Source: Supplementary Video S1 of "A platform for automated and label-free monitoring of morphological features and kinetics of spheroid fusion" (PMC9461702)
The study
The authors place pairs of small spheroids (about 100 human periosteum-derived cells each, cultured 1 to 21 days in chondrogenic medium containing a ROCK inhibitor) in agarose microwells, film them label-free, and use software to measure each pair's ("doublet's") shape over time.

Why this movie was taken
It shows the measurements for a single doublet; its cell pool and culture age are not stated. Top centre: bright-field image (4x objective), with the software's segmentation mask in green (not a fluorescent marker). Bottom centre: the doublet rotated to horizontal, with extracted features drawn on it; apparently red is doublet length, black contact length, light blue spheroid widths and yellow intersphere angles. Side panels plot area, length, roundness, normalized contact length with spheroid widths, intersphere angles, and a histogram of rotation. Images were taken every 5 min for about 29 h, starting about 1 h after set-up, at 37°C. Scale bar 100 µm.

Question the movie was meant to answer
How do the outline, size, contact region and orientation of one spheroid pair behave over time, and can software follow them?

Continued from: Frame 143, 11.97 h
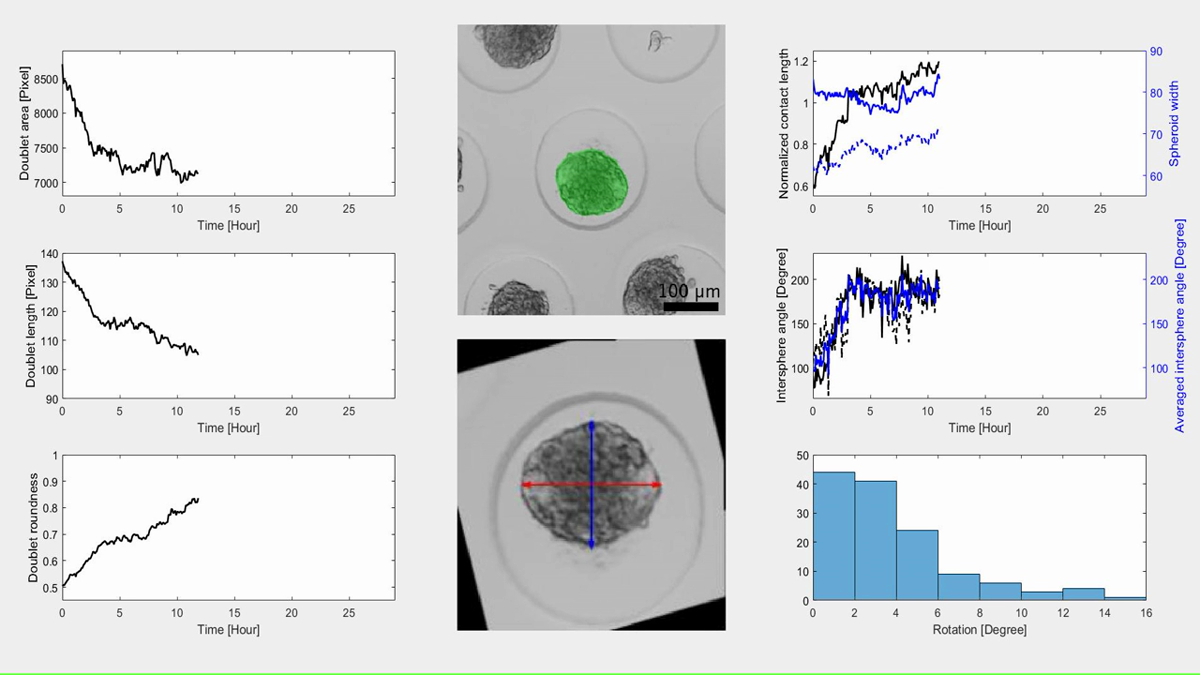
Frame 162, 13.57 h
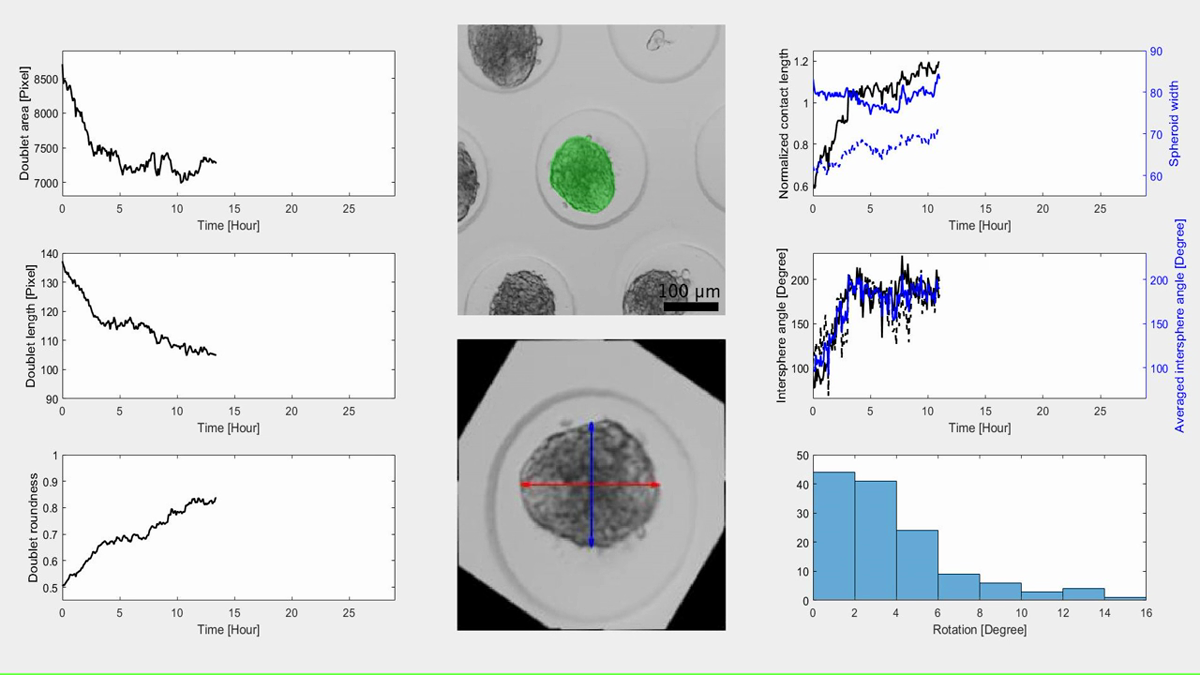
Rounding pauses, but the body does not simply keep its old form: a new taper develops at the opposite end. The end that came from the smaller partner stays broad, while the end that came from the larger partner narrows and looks more transparent, so by 13.5 h the narrow end is the reverse of the original one. Surface tension should erase a taper, not rebuild it elsewhere. Slow rolling or tilting that shows a different profile, or cells shifting along the body, is therefore probable. Roundness stays near 0.83, with a small dip before 13 h, and length barely changes at 105–106. Projected area rises from about 7,150 to 7,300 without lengthening. Slight broadening, flattening or surface cells entering the mask could explain it; growth is unlikely this fast.

The body turns one way, swings back by about 13 h, then turns forward roughly 50° in half an hour. A small rounded cell or bleb keeps its place on the flank of the former smaller end, so this is real rotation, not just reassignment of an uncertain long axis. The rotation histogram has stopped updating and misses it. Faint loose material also largely follows its flank, so some is probably tethered.

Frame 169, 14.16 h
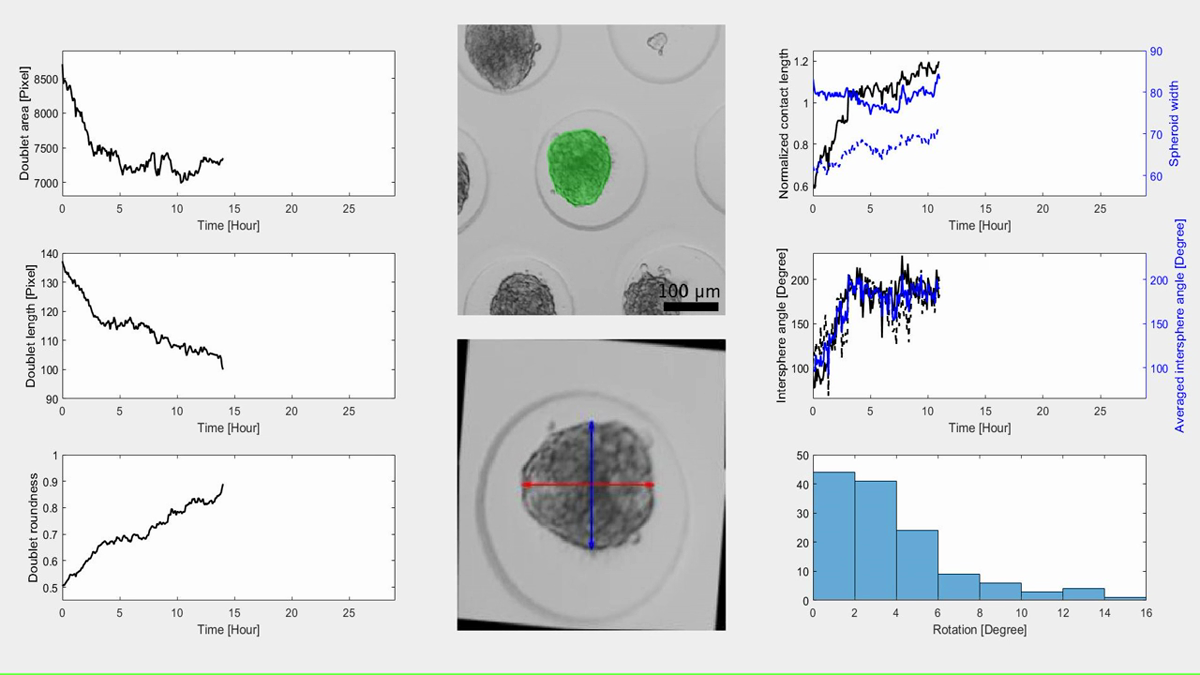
The pair leaves its pause, shortening abruptly from about 105 to 100 while roundness jumps from 0.83 to nearly 0.89. Most of this comes after about 14 h, within two or three recorded steps. Projected area holds or rises slightly, to about 7,350, and the body widens a little, so material is redistributed rather than lost from the profile.

The shortening is local: the blunt end, which came from the smaller partner, broadens and flattens while the former larger end stays tapered, making the outline more angular even as the roundness score rises. Surface tension acting alone should smooth corners, so surface cells shifting at the blunt end, or the body rolling to a different profile, probably contribute. Steady tissue flow would also be unlikely to arrive so suddenly. The gain may therefore be partly transient, as the brief low in length near 8.6 h was.

The body continues turning, by roughly 25–30°, with the small rounded cell or bleb and nearby loose material largely carried along, which supports real rotation.

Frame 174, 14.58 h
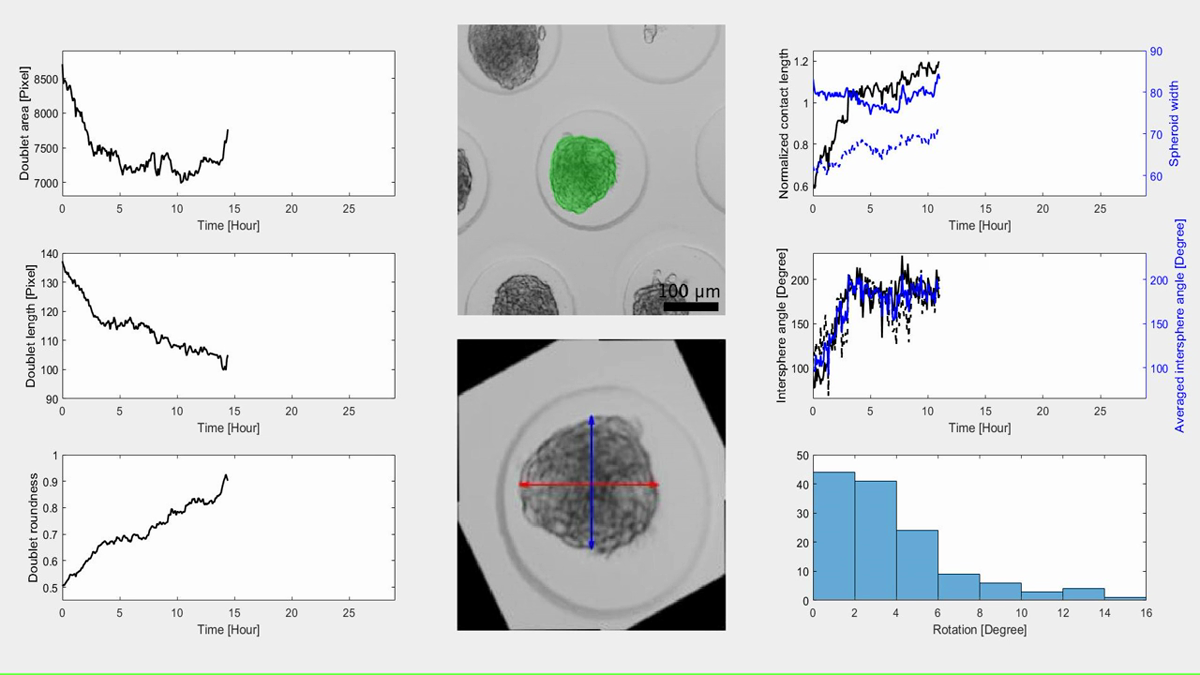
The fused body widens, then lengthens again, so its outline expands instead of simply rounding. For the first 15 minutes or so length stays near 100 while the body broadens, lifting roundness from 0.89 to about 0.92. Length then rebounds to about 105 and roundness slips to about 0.90. This supports the suspicion that the abrupt shortening was partly transient, although a gain over the earlier 0.83 remains.

Projected area climbs about 5%, from 7,350 to 7,750, in 25 minutes, too fast for cell growth or division. Flattening, rolling to show a broader face or surface cells entering the mask are likelier. Cell outlines also look crisper, fitting a change in tilt or height, though focus alone could do this.

The body turns about 30°, mostly in the last 15 minutes, as a rounded cell or bleb keeps its place at the blunt end's corner. Rolling along with this turn is plausible. The former larger end is now the tapered one, more clearly than before, so rounding is still incomplete.

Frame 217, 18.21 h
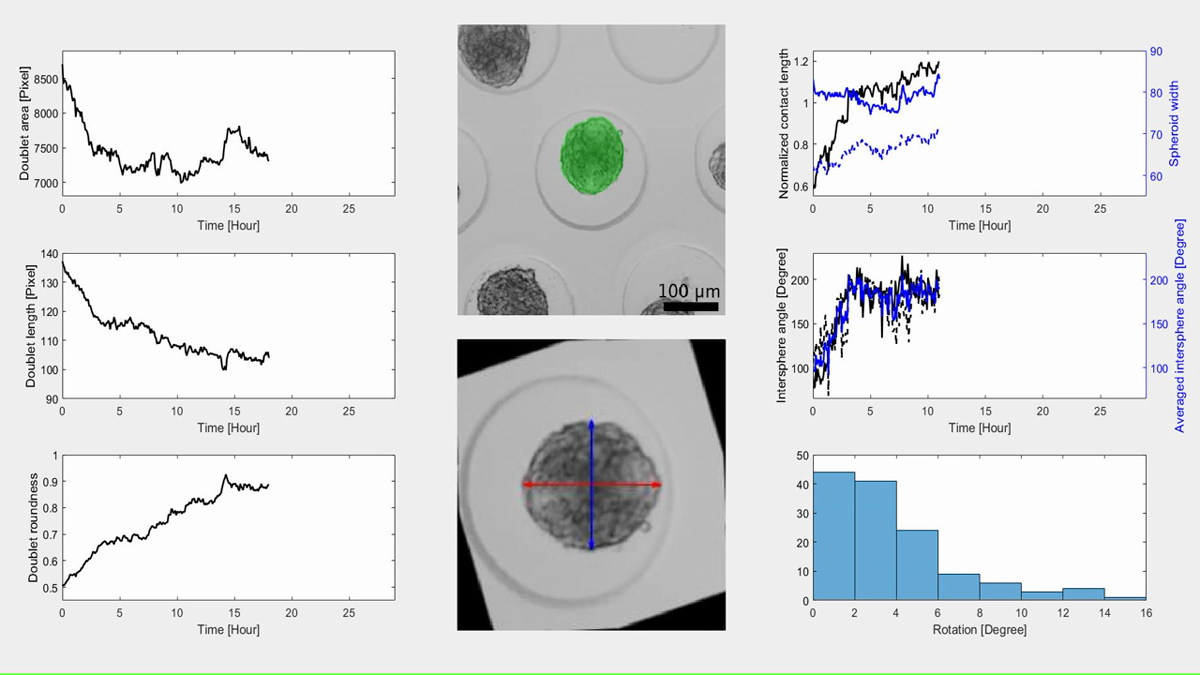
The fused body loses its last clear taper and corners and becomes a smooth, slightly oval mass, as expected if surface tension is still evening out curvature. Its outline stays angular until nearly 16 h, then smooths; the taper at the former larger end fades over the same hours, and by about 17.5 to 18 h both ends are equally broad. Roundness hardly reports this: it falls from its brief 0.92 peak and holds near 0.87–0.89, while length stays around 103–106. The score follows the ratio of the two axes, so it misses the loss of corners and taper.

Projected area peaks near 7,800 at about 15 h, then falls unevenly to about 7,300, its level before the recent expansion. That expansion was therefore temporary, fitting rolling, brief flattening or shifting surface cells better than growth. Compaction could contribute to the decline, but thickness is not visible.

One or two rounded cells or blebs still sit on the surface, so the outermost layer is not fully integrated. The body also shifts within its well while neighbours move differently, so it remains weakly held.

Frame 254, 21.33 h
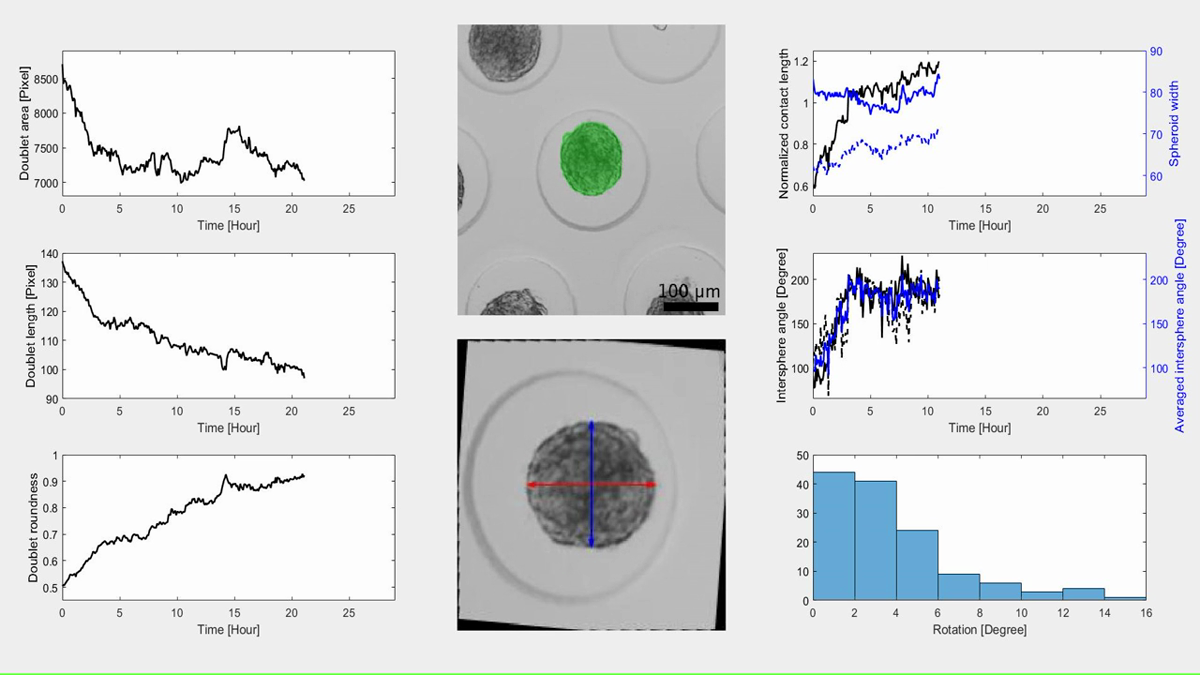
The fused body comes closer to circular, as expected if surface tension keeps removing the last elongation. Its length falls from about 104 to 97, with one early drop, a slow stretch near 100 and another drop after about 20.5 h. Width is nearly the same at the end as at the start, leaving the body a little under a tenth longer than wide. Roundness climbs from 0.88 back to about 0.92, but gradually and without the area expansion that accompanied the earlier peak, which makes real rounding more likely this time.

Length is not becoming width, however. Projected area falls from about 7,300 to 7,050, which suggests compaction or thickening out of the plane. An oval body tilting toward end-on could look similar.

The outline turns briefly angular near 19.7 h, then smooths again, so outer cells probably still shift. A small rounded cell or bleb remains at the surface by the end. As its axes converge, the body's long axis becomes a less certain guide to turning.

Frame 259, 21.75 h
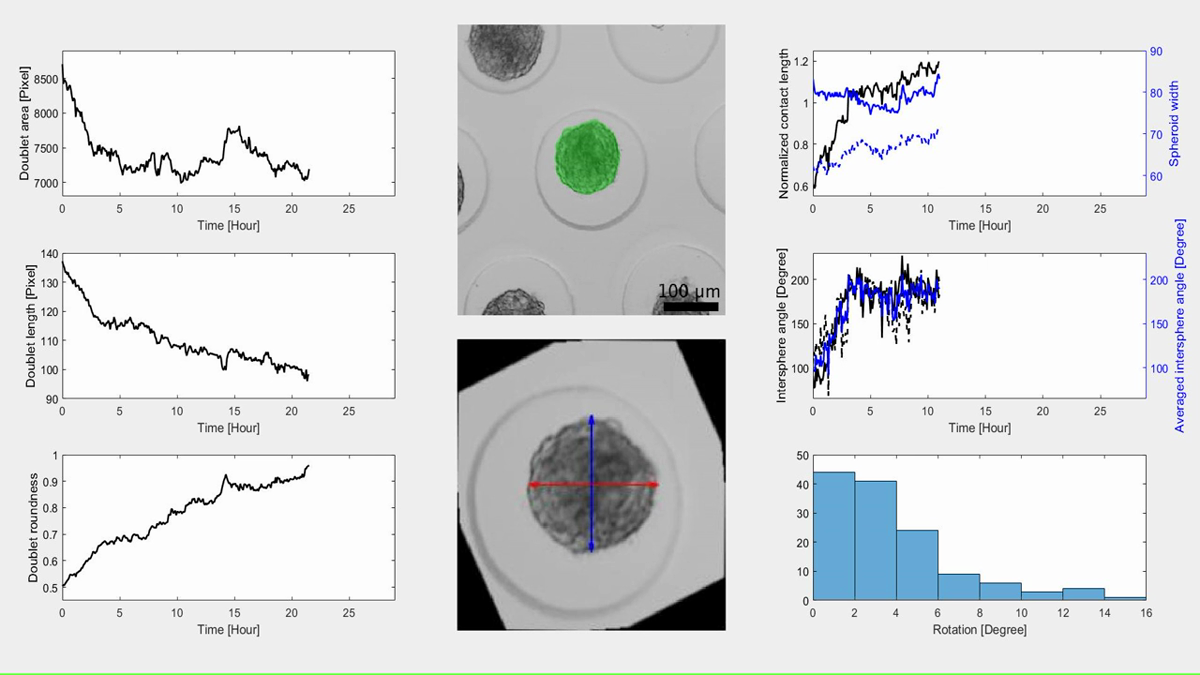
The fused body keeps moving toward a disc-like outline, and this last gain comes from broadening more than shortening. Roundness rises from about 0.92 to 0.96, its highest yet, while length slips only about one unit, to 96. The body's cross-axis grows by roughly 7%, so the two axes come within about 5% of each other.

Projected area rises only slightly, from about 7,050 to 7,200, mostly in the last step. Width therefore grows locally, probably because surface cells bulge at the ends of the cross-axis, where a small rounded cell or bleb sits and the opposite flank comes to a faint point. Slight rolling could do the same. Because the outline is a little more angular even as the score climbs, surface tension alone is not a complete explanation.

The body also turns roughly 25–30° relative to its well, unevenly. The bleb keeps its place on the body, so this is probably real rotation.

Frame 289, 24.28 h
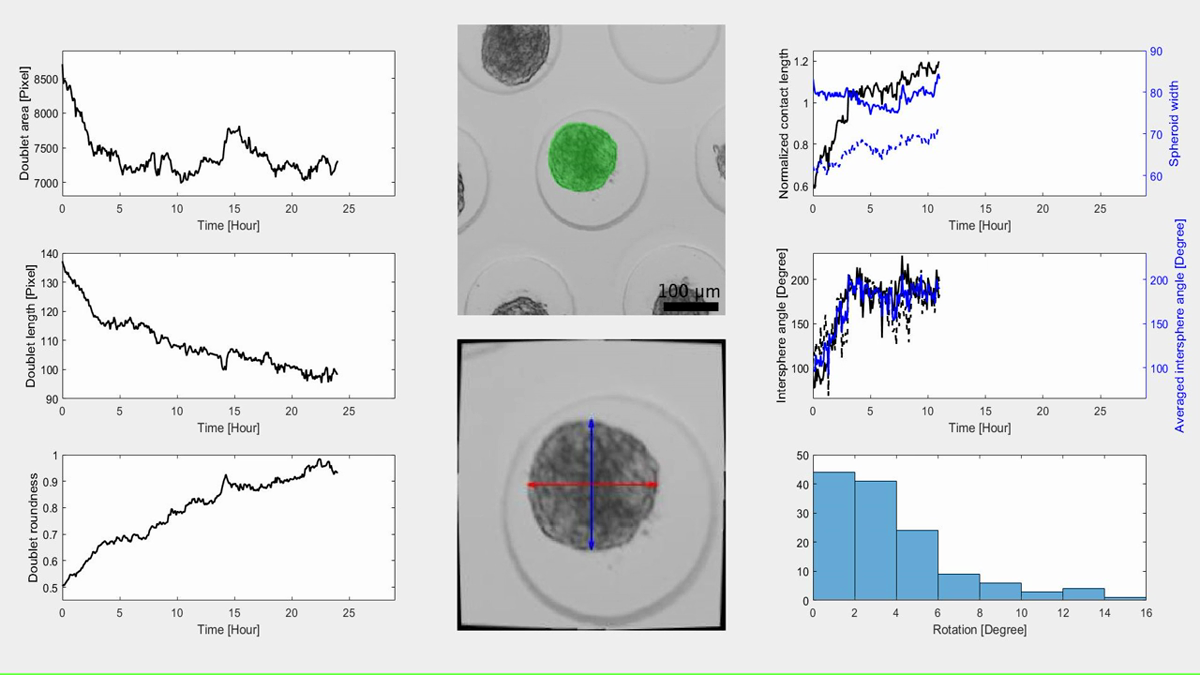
The fused body reaches a nearly circular outline and then fluctuates around it, as expected near a surface-tension minimum, where little curvature difference is left to drive flow. Roundness peaks near 0.98 at about 22.5 h and slips to about 0.93, while length wavers between roughly 96 and 101 with no clear trend. The late fall is probably not loss of fusion: the body becomes slightly oval again, by about 7%, but its outline is smooth and no notch returns. Surface bulges coming and going, or slight rolling, could change the axes this much.

Outer cells remain mobile. Small rounded cells or blebs protrude more clearly, with two standing off the surface by about 23 h, then are no longer distinct by 23.9 h. Retraction, detachment or rolling out of view could each explain this. Projected area rises to about 7,400, falls to 7,100 and returns to 7,300, which fits surface activity, rolling or mask changes better than growth.

The body also shifts off-centre in its well, so it remains weakly held.

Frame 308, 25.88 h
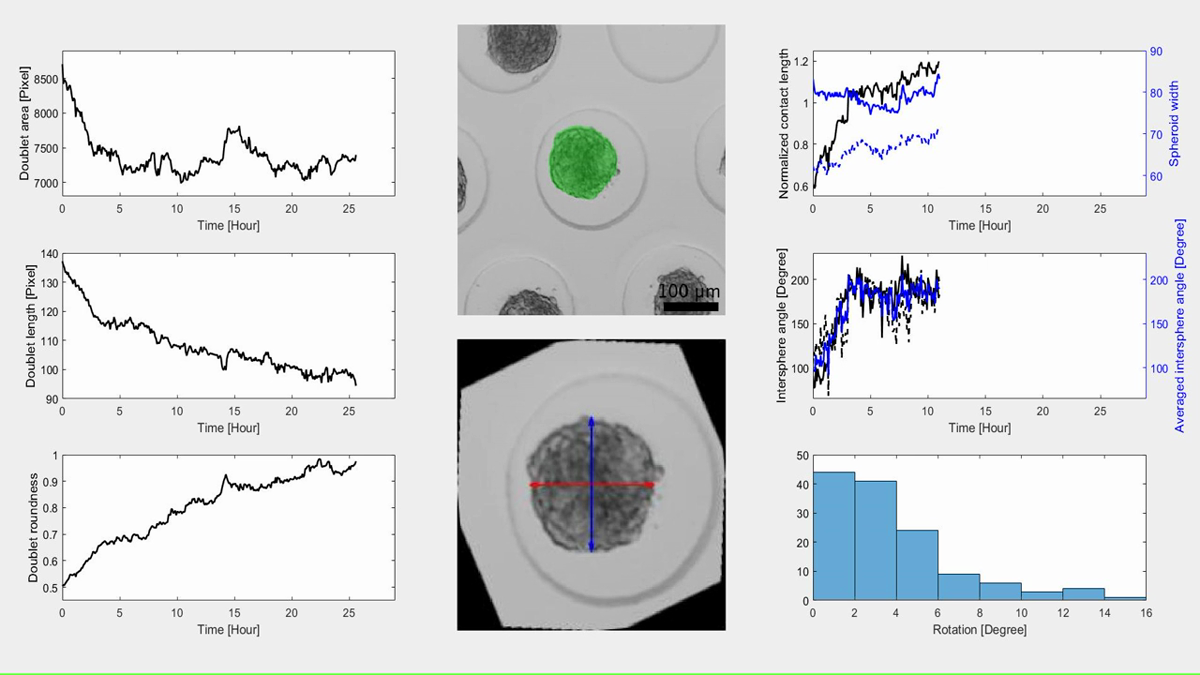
The fused body stays close to its rounded resting shape while its outermost layer becomes rougher. Roundness recovers from 0.93 to about 0.97, supporting the view that the last fall was not loss of fusion. Length hovers near 98–100, then drops to about 95 at the very end. That drop is not clear evidence of further tissue flow: area stays near 7,300–7,400, the two axes end almost equal, and the length line stops short of a protruding cell or bleb.

This protrusion appears on one flank from about 25.1 h and stands out clearly by 25.9 h, as the nearby margin turns angular and more surface cells show distinct outlines. The outer cells are probably rounding, shifting or loosening while the core holds together. A neighbouring body also grows knobblier, so this may be a shared response, such as changing contractility or cell shedding, though rolling or a focus change could exaggerate it.

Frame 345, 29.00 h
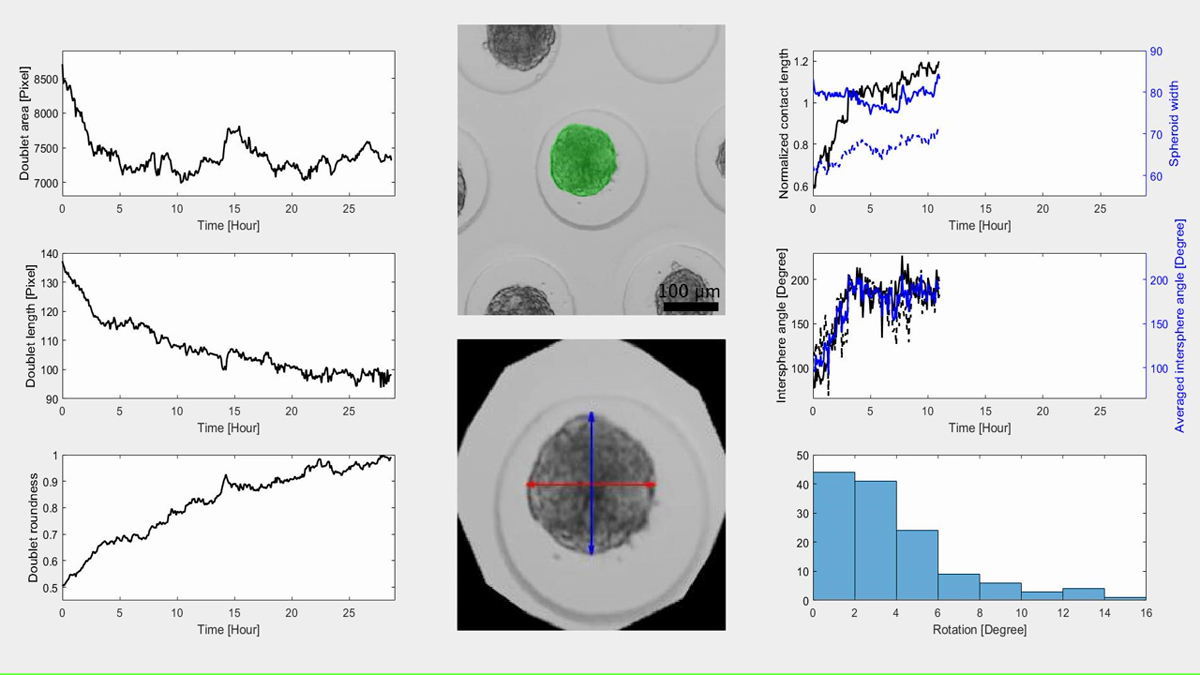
The fused body settles at a nearly circular, quasi-steady shape, as expected when surface tension has little curvature difference left to level. Roundness dips to about 0.95, then climbs to 0.98–1.0 after 28 h, as the body's two axes come within about 2% of each other. Length flickers between about 94 and 101 without trend, probably because a near-circle has no stable long axis; these jumps are not tissue flow.

The surface stays active. The rounded cell or bleb stands off the flank by 26.4–26.9 h and is gone by 27.5 h; detachment or rolling out of view could explain this. Projected area rises to about 7,600, then returns near 7,350. The margin ends smoother while a neighbour stays knobbly, which weakens my idea of a shared loosening.

Overall, length fell from about 137 to 98 and area by about 15%, fast at first, then in bouts. Fusion is essentially complete in outline, but internal mixing remains unseen.

